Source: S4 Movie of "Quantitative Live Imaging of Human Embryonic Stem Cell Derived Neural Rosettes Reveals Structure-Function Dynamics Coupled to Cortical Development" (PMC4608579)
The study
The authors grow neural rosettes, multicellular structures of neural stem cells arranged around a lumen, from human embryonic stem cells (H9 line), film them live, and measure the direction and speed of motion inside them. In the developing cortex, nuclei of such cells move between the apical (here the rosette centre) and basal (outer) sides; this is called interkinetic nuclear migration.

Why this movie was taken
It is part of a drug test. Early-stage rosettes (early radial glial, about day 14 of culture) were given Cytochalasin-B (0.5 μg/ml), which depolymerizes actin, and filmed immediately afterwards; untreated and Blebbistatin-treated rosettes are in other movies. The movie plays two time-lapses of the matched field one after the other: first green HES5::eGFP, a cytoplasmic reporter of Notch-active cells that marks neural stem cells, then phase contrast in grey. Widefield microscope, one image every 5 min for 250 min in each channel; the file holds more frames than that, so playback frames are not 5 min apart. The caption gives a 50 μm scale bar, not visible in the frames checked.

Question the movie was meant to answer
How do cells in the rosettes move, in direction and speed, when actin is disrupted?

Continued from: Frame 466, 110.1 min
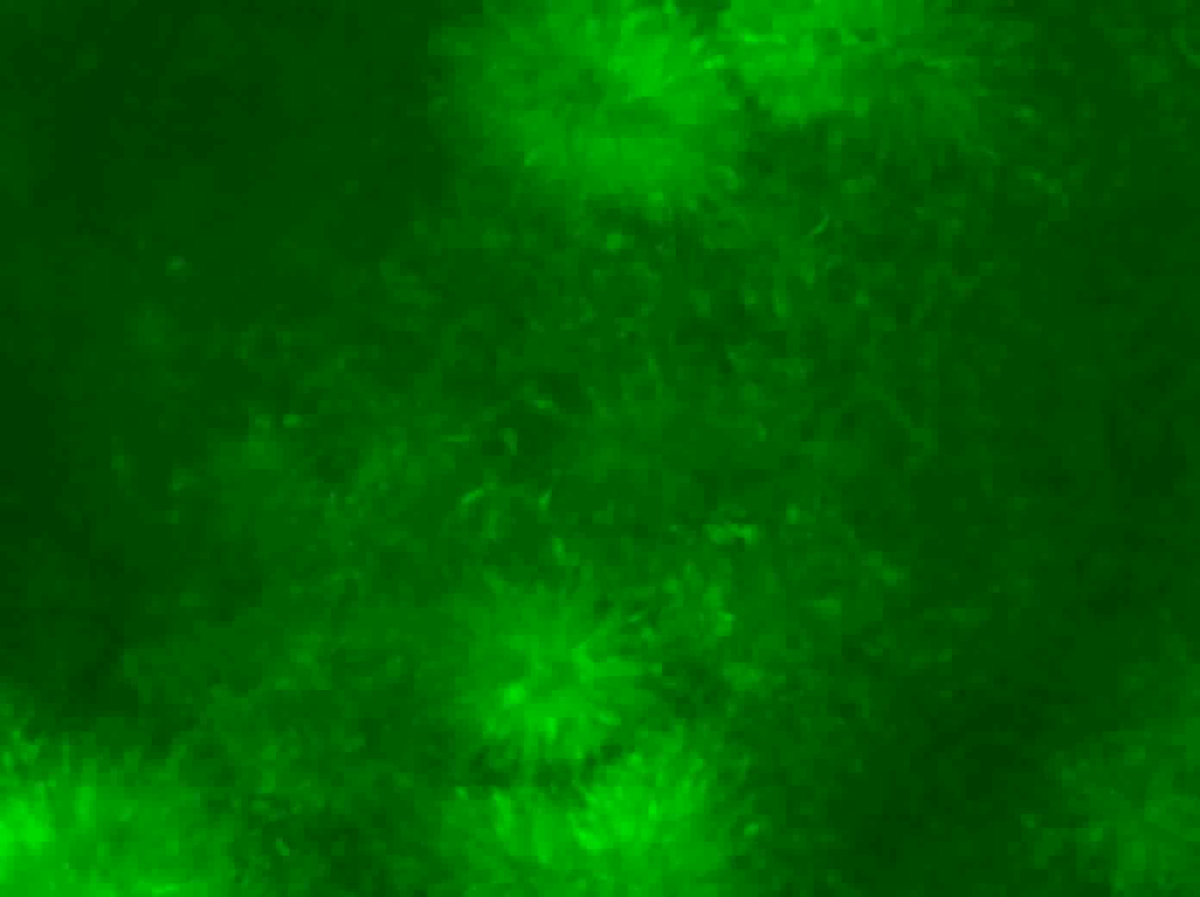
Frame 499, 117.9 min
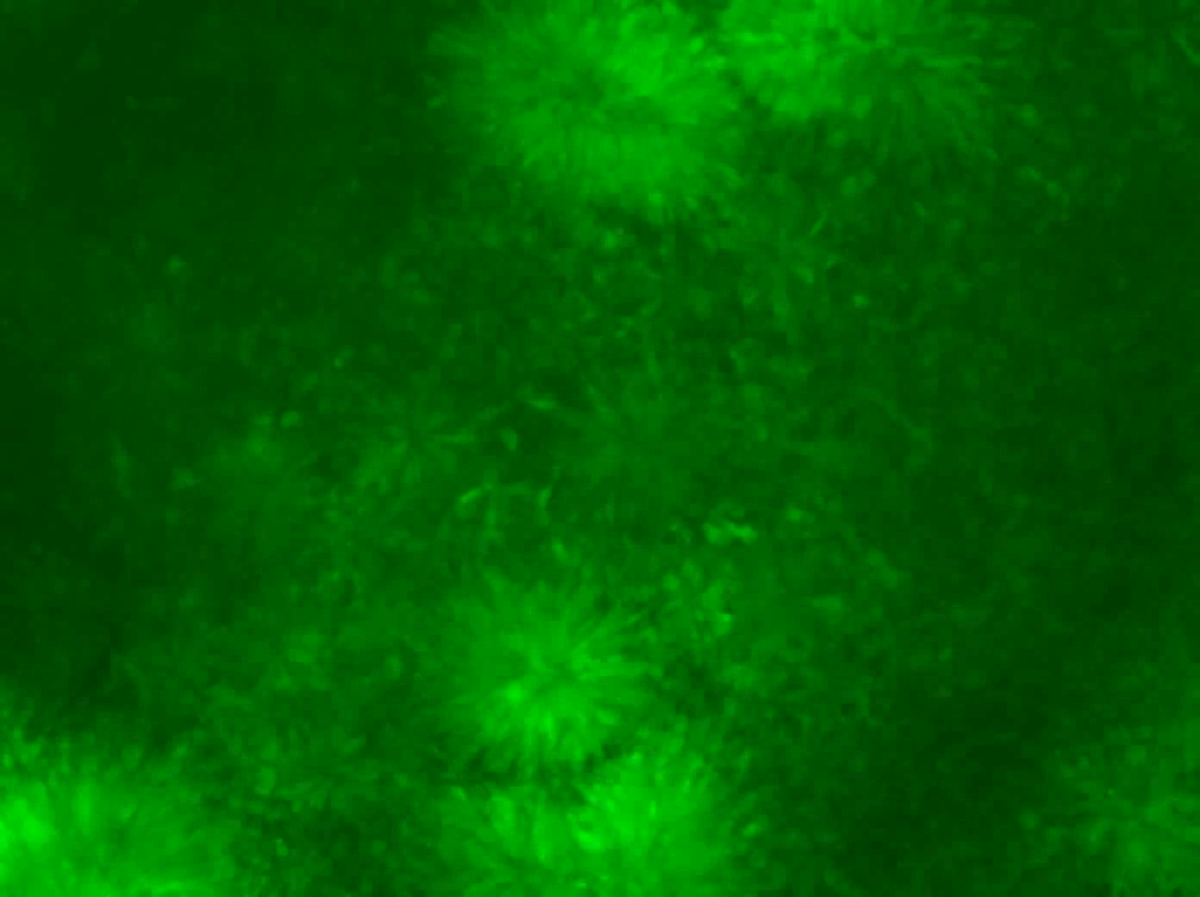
The rounded cell beside the centre of the close-up rosette stays round to about 225 real minutes in Cytochalasin-B. Its HES5::eGFP profile is now nearly circular in the sharper views at 112.7-114.1 and 117.9 min, and it neither reaches the meeting point, drifts outward nor splits. A cell rounded for mitosis could look like this, and mitosis in such cells commonly lasts tens of minutes; a cell body held near the apical side by crowding or by impaired division could as well. A cytoplasmic reporter cannot show chromosomes, so I cannot choose between them.

Spokes elsewhere still reach the basal edge, and the arched process between rosettes keeps its span, so most long extensions persist after almost four hours, although one thin process was lost in the first. At 117.9 min weakly labelled cells also form more than one faint fan, suggesting that several low-reporter rosettes, not one, retain radial order. The shared dimming at 115.3-116.5 min reverses and is not Notch regulation.

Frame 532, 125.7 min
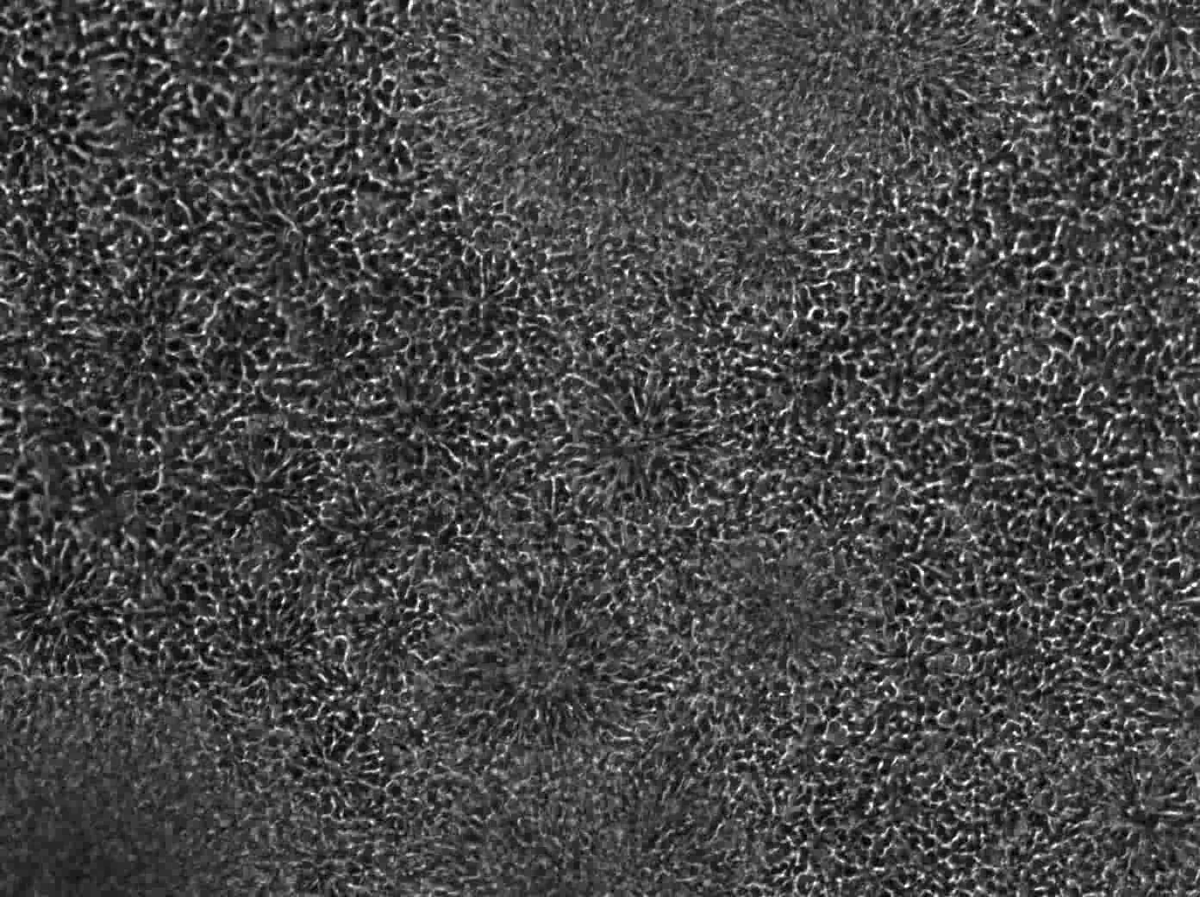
The neural stem cells keep their rosettes to the end of the HES5::eGFP series at 124.5 min, nearly four real hours in Cytochalasin-B: spokes in the close-up rosette still meet at the same point, and the rounded cell beside it stays put without dividing visibly. The film then restarts in phase contrast, so the abrupt change is not a cell response, and this view shows the same cells just after the drug was added.

Phase contrast shows all cells, whatever their Notch activity. Slender cells converge on a clear centre in the weakly labelled area, confirming a rosette with low reporter, and several small ones lie where eGFP was faint. Radial polarity therefore does not require strong HES5 reporter expression. The largest bright rosettes look hazy here, probably because they are thicker, so stacked cells likely add to their eGFP signal. Thickness is not the whole story: the close-up rosette, also bright, shows its cells clearly, while a compact rosette beside it is hazy although its eGFP is weak.

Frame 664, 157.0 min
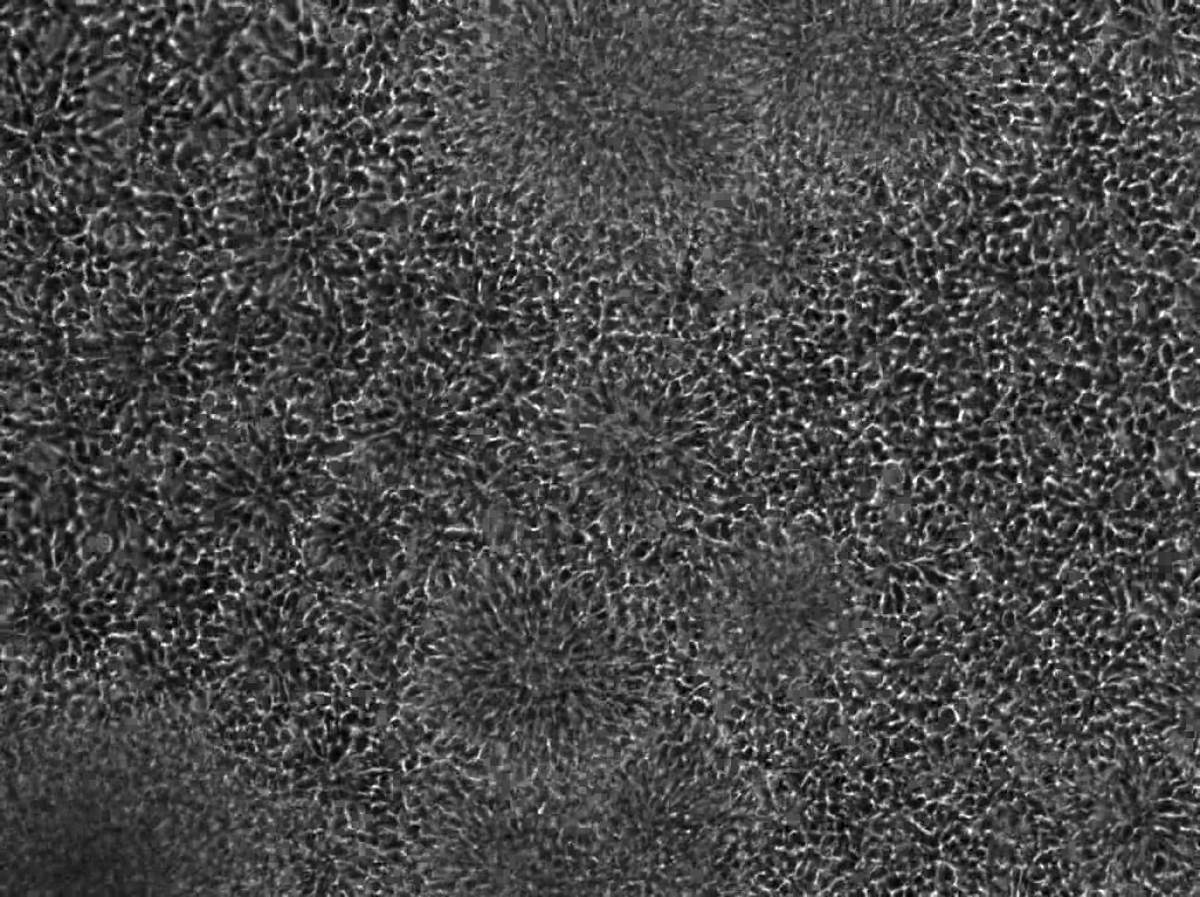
The rosettes draw inward during the first hour in Cytochalasin-B, now seen with all cells visible. Phase contrast shows the outer cells of the close-up rosette shifting toward its centre by about 5% of its radius, as they did in HES5::eGFP, while tissue away from the rosettes shows no such convergence. Untreated and Blebbistatin-treated rosettes in this study do not draw in like this over a similar time, so it is probably a response to actin disruption: outer cells losing outward grip while the apex still pulls.

Between rosettes, cells keep rearranging with no shared direction, but not unusually fast. Their pattern takes about 23 min to lose half its likeness to itself, against about 18 min in untreated cultures, so motility is slightly reduced at most.

The weakly labelled rosette keeps its centre, but from about 146 min its long inner spokes give way to a granular core while outer spokes remain; cell bodies may be crowding apically or the rosette thickening. The close-up rosette's spokes stay clear, so a uniform focus shift is unlikely. A few smooth round bodies stand out between rosettes at 157.0 min; they could be mitotic or dying cells, and no division is visible.

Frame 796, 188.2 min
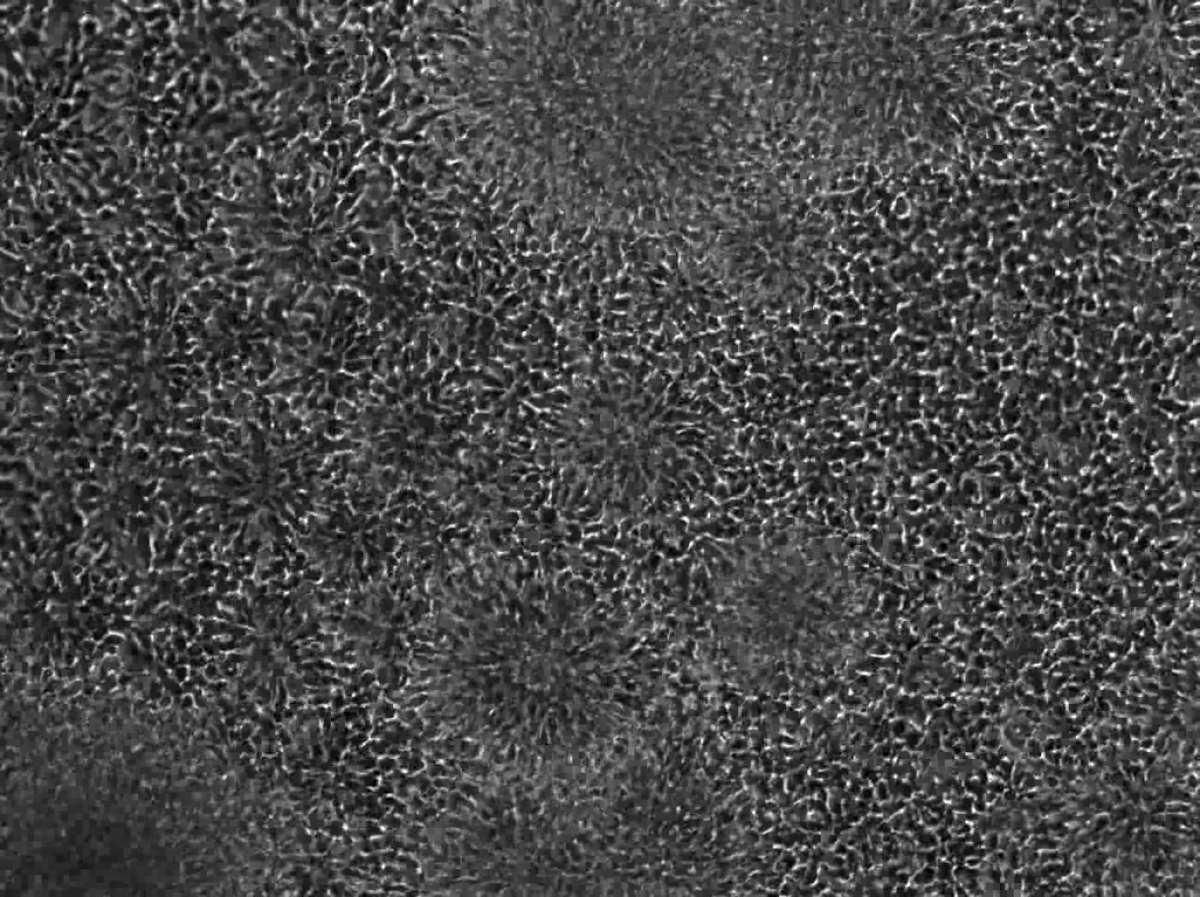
The rosettes finish drawing in and cell movement slows during the second hour in Cytochalasin-B. The outer cells of the close-up rosette reach a total inward shift of about 7% of its radius by roughly 100 real minutes and then stop. Between rosettes, outlines still change with no shared direction, but their pattern now takes about 33 min to lose half its likeness, compared with 23 min in the first hour; untreated cultures stay near 18 min. Gradual loss of actin-based motility would slow cells in this way.

In the close-up rosette, slender cells still radiate around a granular core, while the spokes just outside that core become less distinct. In HES5::eGFP several compact bodies lay beside the centre at this same stage, so cell bodies gathered apically may contribute, though I cannot match them one to one. A fan of elongated cells beside the compact hazy rosette fades after about 162 min into short, rounded outlines. This could be local shortening as cortical actin weakens, or tilting out of focus. The smooth round bodies are no longer distinct by 188.2 min; I see no daughter pairs, so mitosis remains unconfirmed.

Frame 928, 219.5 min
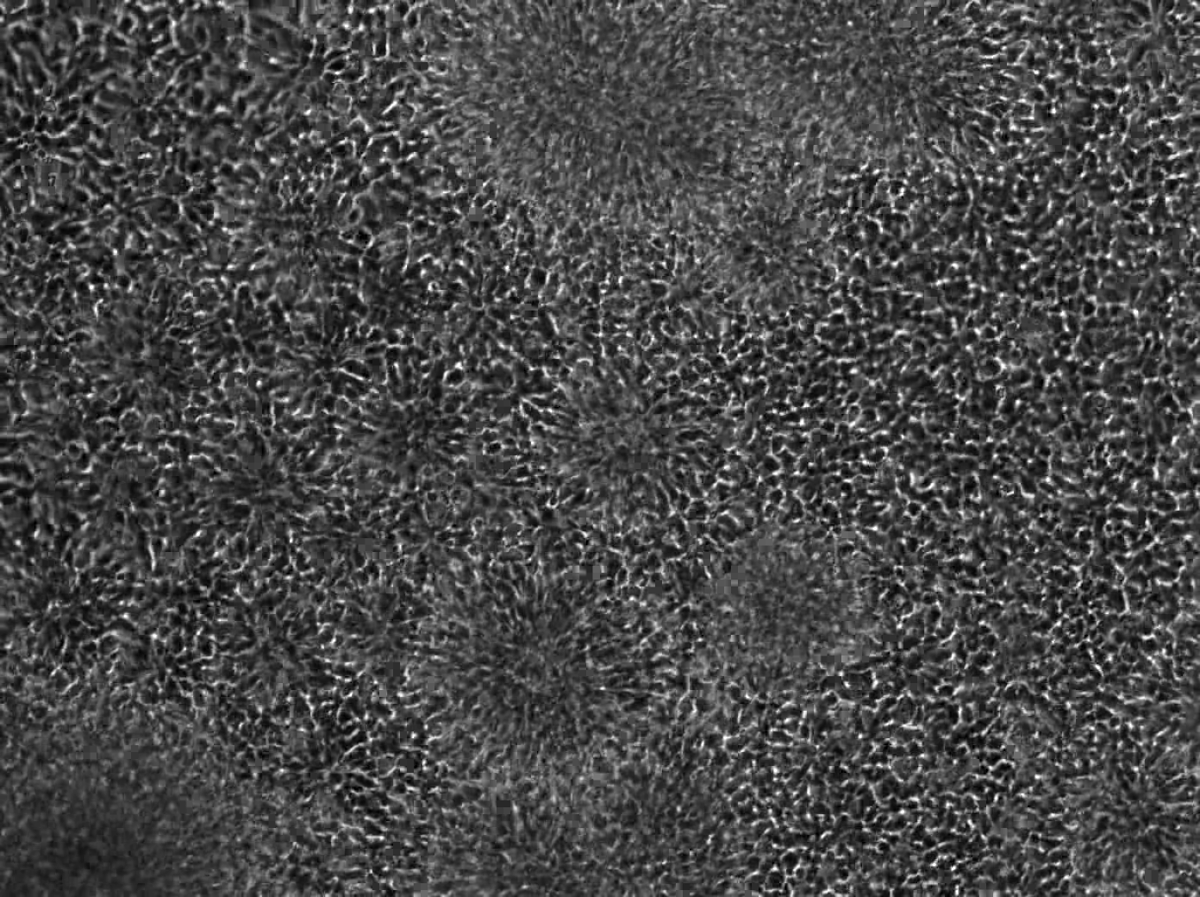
Cells remain slower in the third hour in Cytochalasin-B, while the small rosettes change independently of one another and keep their places. Between rosettes the outlines still reshuffle without shared direction, but they keep more than half their likeness over 30 min, where untreated cultures keep about a third. The rosettes no longer draw inward.

In one small rosette, slender cells converge clearly on a shared centre until about 204-209 min, then its inner spokes become indistinct while the outer ones remain. A nearby fan of elongated cells likewise gives way to finer, granular outlines by 214-219 min. Meanwhile a neighbour that had been vague shows a clearer radial array. Uniform focus drift cannot easily do both, so cells probably tilt or shift locally in tissue of uneven thickness. Lasting shortening from actin loss would be expected to spread more evenly.

The close-up rosette keeps its granular core ringed by slender cells without collapsing, so apical-basal order survives. Single cells cannot be followed in phase contrast well enough to give each a speed, but the tissue as a whole is clearly not arrested.

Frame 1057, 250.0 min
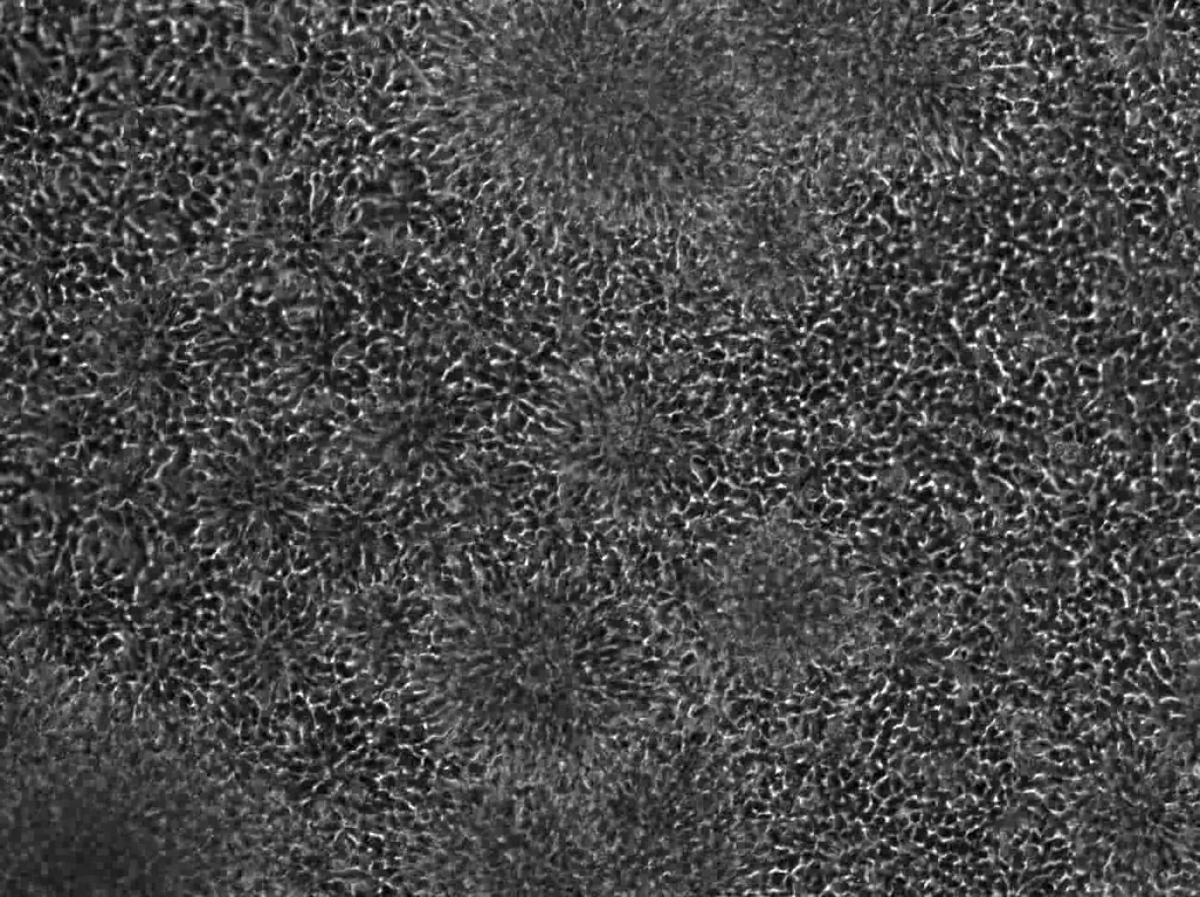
The rosettes survive to the end of the film, nearly four hours in Cytochalasin-B, although radial order looks weaker in some of them. In the close-up rosette slender cells still surround the granular core, but their alignment toward the centre falls off over the last 50 min, and the weakly labelled and compact hazy rosettes also lose clear inner spokes. None spreads or breaks up, so apical adhesion probably outlasts this partial loss of actin. Among the small rosettes, one that showed clear spokes at 219.5 min is vaguer by 250 min, whereas radially arranged cells stand out better in another. Local tilting or shifting could explain the small ones; compression near 242 min blurs detail but not the views before it.

Between rosettes, small closed outlines beside the compact rosette give way from about 235 min to longer, curved ones without a shared direction. This jostling, probably driven by microtubules and residual actin, stays slower than in untreated cultures: over 20 min outlines keep about two thirds of their likeness here, under half there. Overall movement is therefore reduced, but phase contrast cannot isolate the nuclei.

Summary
Human neural stem cells form rosettes by gathering their apical ends around a centre and extending basal processes outward. In other neuroepithelia, cadherin-actin junctions hold this apex, while motors, actomyosin and crowding move the nuclei. Here the rosettes outlasted nearly four hours of Cytochalasin-B, but they did respond. Each half of the film covers the whole series, so real time runs about twice as fast as the labels. In the first 100 real minutes the outer cells of the close-up rosette drew inward by about 5-7% of its radius, seen in HES5::eGFP and again in phase contrast. Dark gaps opened between rosettes within the first hour (labels 14-34 min), and an outlying cell lost a thin process by 18-21 min. Near the apical centre a few spokes condensed into compact bodies, of which some moved apically, one faded (75-84 min) and one rounded up (105-118 min). Between rosettes, cells kept reshuffling without shared direction, progressively more slowly. Residual actin, contacts and microtubules probably preserved the architecture.

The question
Direction: inside the rosette the visible movement was mainly radial and inward. The outer tissue crept toward the centre early and then stopped; two other rosettes in the field did the same, while untreated and Blebbistatin-treated rosettes measured alike did not. Individual HES5::eGFP bodies moved apically by about a tenth of the rosette radius or more, over roughly 20-75 real minutes (labels 0-42 and 70-96). Movement between rosettes had no shared direction.

Speed: cells slowed. In phase contrast the pattern between rosettes took about 23 min to lose half its likeness in the first hour, 33 min in the second and longer later, against about 18 min throughout in two untreated movies. At this dose actin disruption thus reduces motility without stopping it or abolishing radial order. There is one movie per condition, and focus, compression and cell density differ. eGFP is cytoplasmic, so how far nuclear migration itself slowed remains open.

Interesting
1. Rosettes contract slightly and separate soon after the drug (labels 0-52 and 126-178 min). Outer cells may lose substrate grip or bridging contacts while the apex still pulls. Confidence is moderate for the movement, low for the cause. Test: vehicle control with membrane label, gap-width measurement, and laser cuts at the rosette edge with and without Cytochalasin-B.

2. Spokes condense into compact bodies beside the apex, and one rounds up over about two real hours (65-118 min). This resembles mitotic rounding with basal process withdrawal, known in human neuroepithelial cells (PMC5290330). A similar body forms in an untreated rosette, so it need not be a drug effect. Confidence is moderate for the shape change, low for mitosis. Test: live H2B with membrane label, and phospho-histone H3 staining.

3. Some rosettes have radial cells but little HES5::eGFP (117.9 and 125.7 min). Polarity may not require strong Notch activity, or these rosettes may be thinner. Their existence is fairly certain, the Notch reading is not. Test: confocal eGFP per cell with HES5 RNA, N-cadherin and ZO-1 staining.

